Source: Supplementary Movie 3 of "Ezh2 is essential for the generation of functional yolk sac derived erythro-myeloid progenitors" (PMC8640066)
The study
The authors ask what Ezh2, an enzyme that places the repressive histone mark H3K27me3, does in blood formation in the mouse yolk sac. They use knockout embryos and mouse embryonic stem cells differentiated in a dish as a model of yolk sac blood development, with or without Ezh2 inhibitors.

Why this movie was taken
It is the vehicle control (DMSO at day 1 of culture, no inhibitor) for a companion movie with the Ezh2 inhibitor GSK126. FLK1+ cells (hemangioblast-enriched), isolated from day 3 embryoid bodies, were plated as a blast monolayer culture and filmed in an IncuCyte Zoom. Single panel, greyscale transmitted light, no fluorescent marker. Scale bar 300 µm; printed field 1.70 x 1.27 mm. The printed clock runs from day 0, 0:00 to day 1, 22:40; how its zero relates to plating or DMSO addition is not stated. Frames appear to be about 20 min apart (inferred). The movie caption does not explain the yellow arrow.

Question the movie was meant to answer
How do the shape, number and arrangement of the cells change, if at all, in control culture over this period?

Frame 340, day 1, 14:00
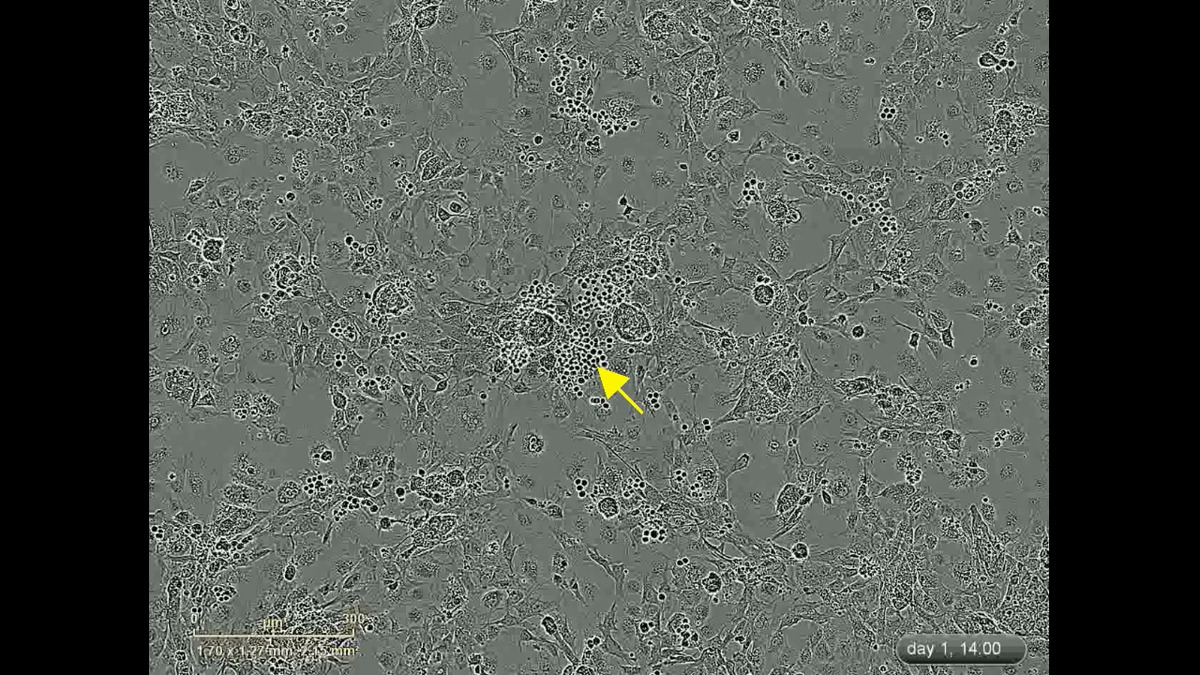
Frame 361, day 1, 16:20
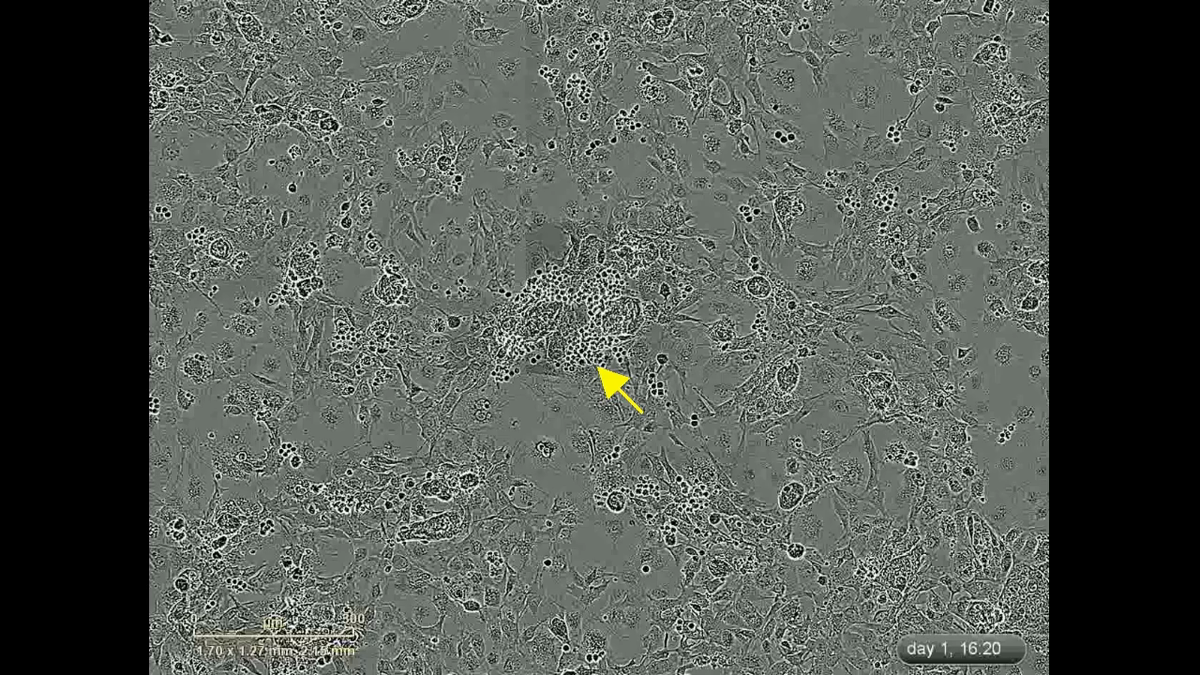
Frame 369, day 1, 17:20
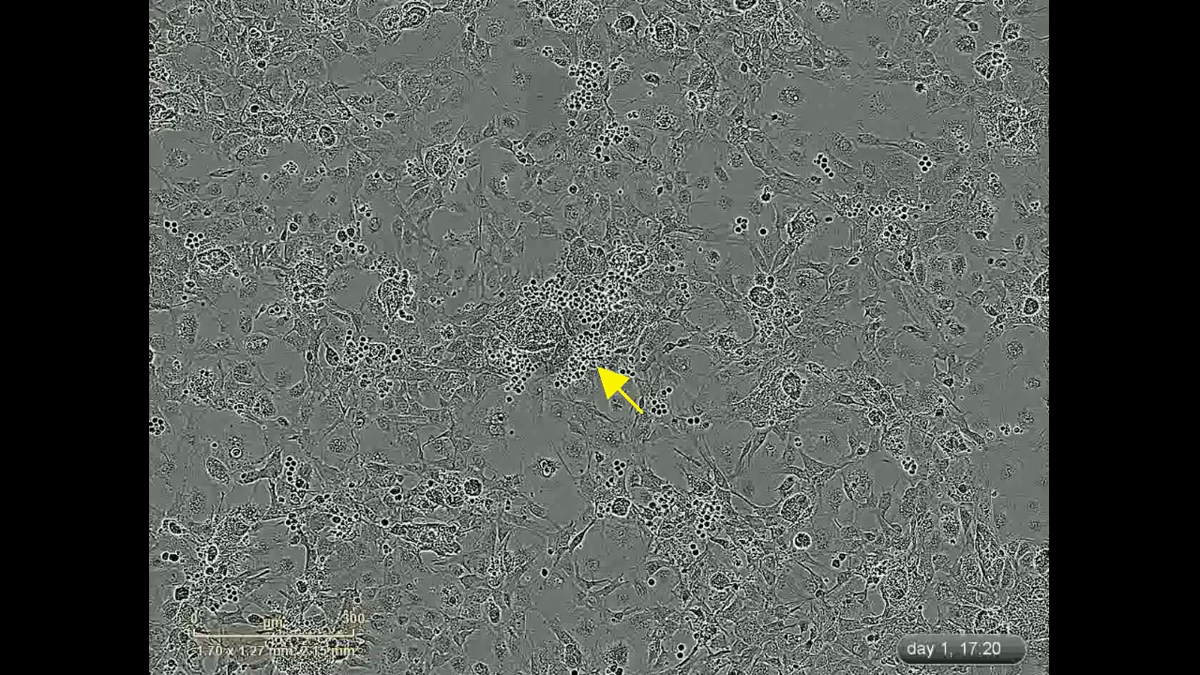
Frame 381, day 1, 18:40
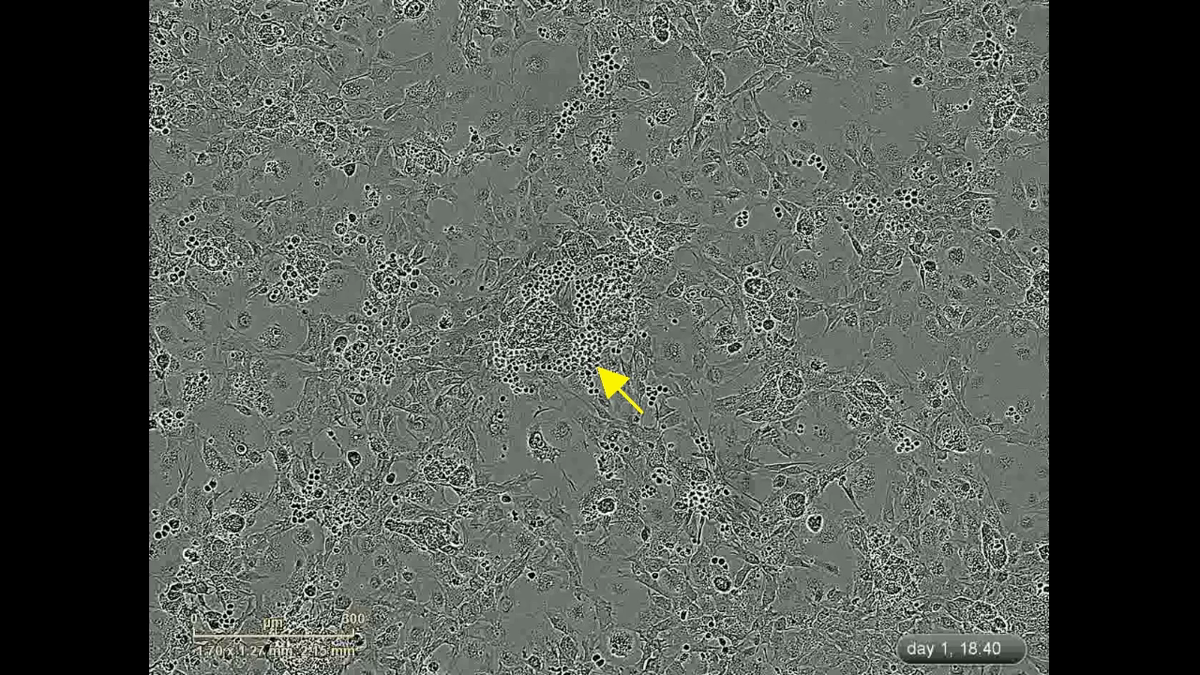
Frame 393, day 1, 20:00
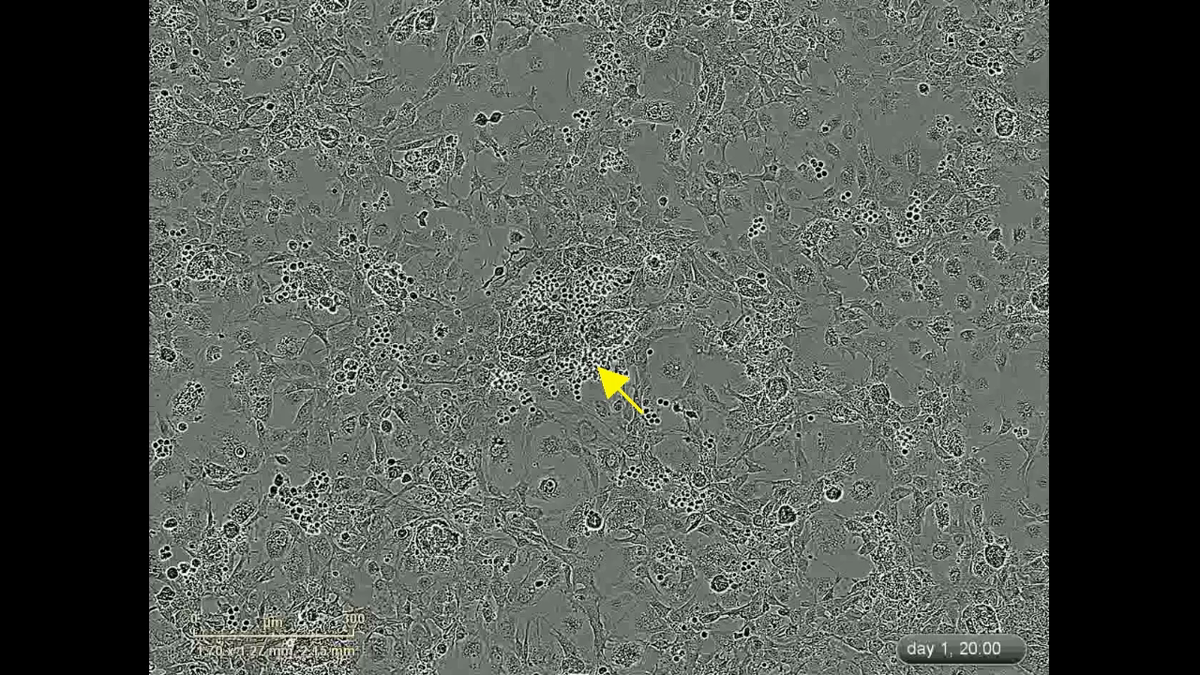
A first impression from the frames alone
Round, loosely held cells repeatedly regroup over hundreds of micrometres yet stay at one colony. Seen: round cells extend to the upper cluster by day 1, 14:00. They draw back into a cap by 16:20, move below the core by 18:40, return to the cap by 20:00, and split into a cap and a lower band by 22:40. Few appear to scatter into the surrounding layer. Inference: cells late in endothelial-to-hematopoietic transition may crawl collectively and be held by weak adhesion, by an attractant, or by the shape of the adherent bodies. Medium flow or plate handling could produce part of the movement.

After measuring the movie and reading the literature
Blood cell colony stays put while changing outline
In one control colony of mouse stem-cell-derived blood precursors, round cells are found both above and below the adherent core in all 27 images over nine hours while the outline changes, so the large back-and-forth regrouping first reported is not seen, although individual cells could not be followed.

When mouse hemangioblasts grow as a blast culture, adherent cores form and round blood progenitors gather around them. The first reader proposed that late in the control movie these round cells repeatedly swing from one side of the core to the other yet stay faithful to their colony.

First, what cannot be said. Images are 20 minutes apart, so no cell was tracked, and retention of individual cells is untested. The counts do not settle it: detections near the core stay flat while those in the surrounding ring rise by 29 to 64 per cent, which may be outline growth, new cells, texture or some dispersal.

What is seen is narrower. The window holds 27 real images, all viewed. Both the cap and the lower band contain more round-cell detections than 95 per cent of matched background boxes in 27 of 27 images. The colony's place persists, and its outline changes.

The reported reversals do not appear. The cap's share is 0.29, 0.39, 0.39, 0.35 and 0.43 around the five named times. Had 30 per cent of the cap moved below the core at frame 381, the share would have been 0.27. Upper-half counts rise, not fall, up to that time and fall, not rise, by 393. Cap and lower counts do not trade off, and the pattern mostly drifts away from its start without a clear return. One feature leans the other way: the cap dips near frame 390 and refills by 399, with correlated residuals. The lower band does not mirror it. The detector also marks some adherent texture, so this modest fluctuation is left open.

The simplest account is an ordinary, loosely attached colony moulded as adherent bodies change shape. Weak attachment is expected, since GFI1 proteins silence endothelial and adhesion genes as cells round up. What reshapes the colony is inferred; body enlargement was seen but not measured. The one GSK126 colony is likewise persistent and gradually reshaped. One patch of sorted embryo cells persists without a core, so staying together need not require a core, though that culture differs. Whole-field flow was not detected, but the test leans on adherent texture and cannot rule out movement of loose cells. Collective crawling and roles for integrin, CXCR4 or KIT are untested.

The paper already reports cores with colonies of round budding cells; Figure 3d shows this final arrangement and Supplementary Figure 7c only the scheme. The nearest paper opened shows blood cells emerging from tight adherent clusters in blast-colony time-lapse. Little new remains: a count, in one colony, of where round cells sit.

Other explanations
1) Collective crawling or local surging of round cells, held by adhesion or attractant: about 0.13. For: cap residual wave, outline change within 20-40 min. Against: no cap-lower trade-off. Needs tracks and blockade; neither available. 
2) Medium flow or handling: about 0.04. Against: whole-field displacement peak within 1 px (2-px bins) in every interval, with an injected 8,-6 px shift recovered as 7.6,-5.5. Limit: this includes adherent texture, so it is weak for loose cells; the nearest-neighbour version failed its own control (8 px read as 1.9). No beads. 
3) Stage jitter, compression or detector noise as main cause of the apparent change: about 0.04. Jitter is real but was removed, and shape change remains visible. 
4) Rapid exchange with cells from elsewhere: about 0.04, not excluded; annulus counts rise.

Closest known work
Nearest: PMC5526883 (opened): mouse ES-derived blast colonies imaged every 30 min; marked cells emerge from tight adherent clusters within the core and proliferate. Same system and arrangement; differs in following primitive red cells, and the passages read do not measure redistribution. What is left as new: only a count showing that one colony keeps round cells on both sides of its core for nine hours, a descriptive detail. 
PMC8640066 (source, opened): same colony; reports cores and round budding cells. 
PMC4993433 (opened): GFI1/GFI1B with LSD1 silence endothelial and adhesion genes and cells become round and non-adherent; explains looseness, not position. 
PMC9550822 (opened): endothelial clusters from which blood cells arise and round floating progenitors; stills and flow cytometry. 
PMC2661201 unavailable.

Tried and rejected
Two registration scripts stopped on technical errors and were rerun. Scale-bar reading by colour was unusable; the field width was used. Nearest-neighbour common displacement under-recovered injected shifts and was dropped for a displacement histogram. A colony centroid step of about 3 px per interval, correlating +0.23 (y) and -0.01 (x) with distant cells, rests on the failed matching and is not used as evidence. Seven literature searches found no report of reversing regrouping; a limited search of open papers.

